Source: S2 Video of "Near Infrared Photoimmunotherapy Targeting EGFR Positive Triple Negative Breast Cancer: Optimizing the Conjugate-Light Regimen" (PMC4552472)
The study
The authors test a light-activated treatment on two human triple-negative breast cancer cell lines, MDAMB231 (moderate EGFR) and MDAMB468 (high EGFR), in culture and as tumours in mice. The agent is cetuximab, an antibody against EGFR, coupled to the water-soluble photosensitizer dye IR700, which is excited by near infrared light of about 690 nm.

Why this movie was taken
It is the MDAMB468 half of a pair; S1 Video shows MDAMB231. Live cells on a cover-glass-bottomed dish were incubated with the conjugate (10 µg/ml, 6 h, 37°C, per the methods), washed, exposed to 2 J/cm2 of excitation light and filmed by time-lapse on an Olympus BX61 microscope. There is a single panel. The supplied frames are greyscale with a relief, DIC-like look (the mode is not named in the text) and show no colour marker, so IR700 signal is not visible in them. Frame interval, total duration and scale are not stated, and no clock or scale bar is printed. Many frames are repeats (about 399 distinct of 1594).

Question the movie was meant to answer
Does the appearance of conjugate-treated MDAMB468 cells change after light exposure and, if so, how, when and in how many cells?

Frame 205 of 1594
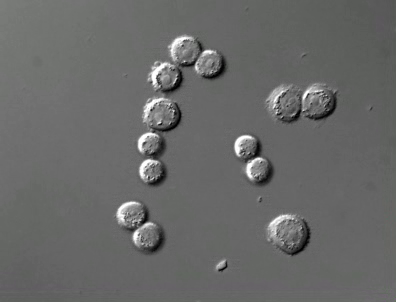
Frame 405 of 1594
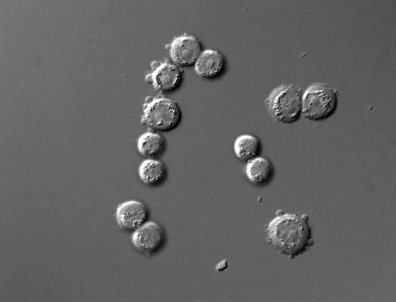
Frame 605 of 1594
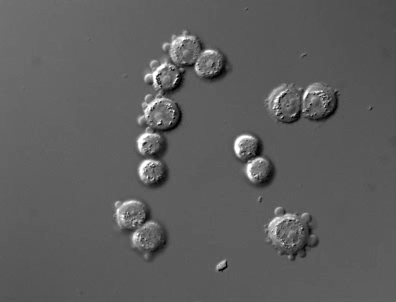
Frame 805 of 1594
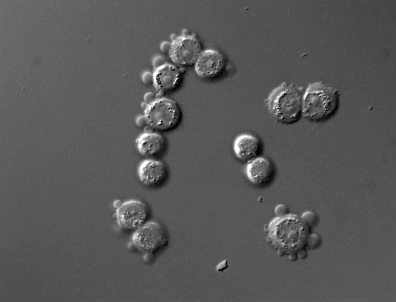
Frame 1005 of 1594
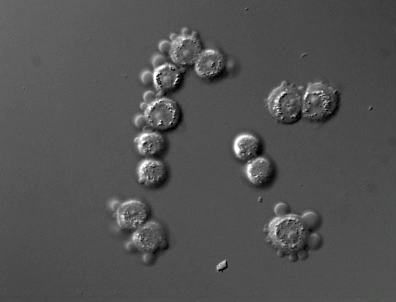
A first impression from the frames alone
Two forms of injury: blebbing at nearly constant body width, or whole-body swelling that precedes or replaces blebbing. The frames show the third cell and its large neighbour accumulating blebs while their bodies keep nearly the same width. The small round cells widen smoothly long before any distinct bleb. Membrane leakage would be expected to push fluid in everywhere, so the difference suggests that membrane-cortex attachment, membrane reserve or cell-cycle state decides where the added volume goes. A smooth outline would then be a poor sign of survival. Known work describes swelling followed by blebbing in this line; the split between cells in one field is the less explained part. The mechanism is inference.

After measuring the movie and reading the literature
Some injured cells bleb, others mostly widen first
After the light treatment, 2 of 13 cells bubbled early with almost no change in body width, while four small round cells grew about 20-30% wider and at least three of them did so before any clear bubble, but at least four other cells did both, so two separate forms of injury are not shown.

The tests that would decide this finding, a z-stack and a permeability or membrane dye, cannot be run on this movie. Height, volume and cause are therefore untested.

What is seen is a contrast among named cells. Two of 12 measurable cells, the third chain cell and its large neighbour, blebbed within the first 50-230 file frames and ended at -0.3% and -3.4% in body diameter. All 4 small round cells ended 21-29% wider. In 3 of these 4 the widening came before a distinct bleb: one first blebbed near frame 907-1006, one showed only faint out-of-focus blebs after about frame 1108, and one showed none. The fourth is unsettled, because a bleb touches it from about frame 181. A second estimator agrees on the end state: about +1 px in the two blebbing cells, +4.8 to +7.3 px in the four small ones. Blurring shrinks the measured diameter and an imposed magnification is recovered.

Several measurements go the other way. Half-maximum edges moved 2-3 px outward even in the two 'constant' cells. One small cell widened on one side only, and interior texture did not expand in another. At least 4 of 12 cells widened by 8-18% while carrying blebs, so two separate forms are not shown.

Widening falls with starting diameter (rho -0.77, n=12), but without the four small cells this is rho -0.67, p=0.07, and with the second estimator -0.35, p=0.35. It is a small-versus-rest contrast found after the fact, not a size law. A geometric reading, with round cells free to widen and flatter cells held at their footprint, is my preferred inference at about even odds. Dose, cell cycle and membrane-cortex attachment remain open. Out-of-focus blebs mean that a smooth outline does not prove absence of blebs.

The one other movie is another line with a weak response and tests nothing here; no untreated movie exists. The source paper reports swelling and blebs as a pooled description, and Fig 1C shows uneven blebbing without measurement. The nearest paper, PMC5732807, already gives swelling before blebs, irregular and marginal blebs, and dose-dependent forms in this line. What is left is the variation between neighbours at one dose in one field: a small extension of known behaviour.

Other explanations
Overlapping, so figures do not sum to 100. (1) Single-plane illusion: blebbing bodies swell equally in height and smooth cells bleb off-plane. For: out-of-focus blebs in p10 and c2, faint ones beside L4 and a12; debris contrast about doubles, so focus or contrast drifts. Against: blur does not produce widening; p9 shows no bleb, but off-plane ones cannot be excluded. The deciding test (z-stack) cannot be run. Sizeable contribution about 40%. 
(2) Different injury dose or timing (bound conjugate, EGFR, cell cycle). For: known in HSC3 and CAL33; Fig 1C labelling is uneven by eye. Against: delay alone does not explain c3 and L4 unwidened at the end. Not measurable here. About 25% as main cause. 
(3) Cell-intrinsic membrane-cortex attachment or membrane reserve (the first reader's). For: c3 against bl7 of like size, one pair; bleb-prone subsets exist in HT1080. Against: nothing here measures it. About 15%. 
(4) Tracking or defocus artefact alone for the named-cell contrast: about 5%; two estimators agree.

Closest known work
Nearest: PMC5732807 (opened), MDA-MB468 with panitumumab-IR700, 3D quantitative phase. Same: 33% volume rise before blebs, irregular bleb formation, blebs at the adherent margin that fuse, rupture without blebs at longer exposure, varied morphologies tied to light dose. Left as new: cells within one field, at one dose, differing in body width versus blebs (2 of 12 blebbing without widening, 3 of 4 small cells widening first). 
PMC13184561 (opened in passages): cetuximab-IR700; rupture or swelling without rupture in HeLa; cell cycle alters EGFR and timing in other lines. Not the bleb/body split. 
PMC3758302 (opened in passages): neurons; swelling and blebbing are distinct processes. 
PMC10778383 (opened in passages): blebbing and non-blebbing HT1080 cells in one culture, linked to vimentin; not necrosis. 
PMC8293990 (opened in passages): astrocyte pyroptosis; osmotic pressure and cytoskeleton in swelling and blebbing.

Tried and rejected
Half-maximum edges: grow with rim blur, reported but not relied on. c1: tracker jumped (-19%) and the template shift was unstable; excluded from the main test. Interior texture scaling: inconsistent, at its search limit in s5, p10 and bl8. DIC rim amplitude as height proxy: saturates. Bleb onset vs widening: rho 0.48, p=0.16 or 0.65, p=0.04 (n=10) depending on how s5 is scored, so not claimed. A size trend within the 8 larger cells (p=0.07 and p=0.35) and within the 5 smallest (rho -0.5, p=0.39) is not established. Splice at f1171-1180: a brightness/focus step with continuous outlines. Bimodality not testable with 12 cells.

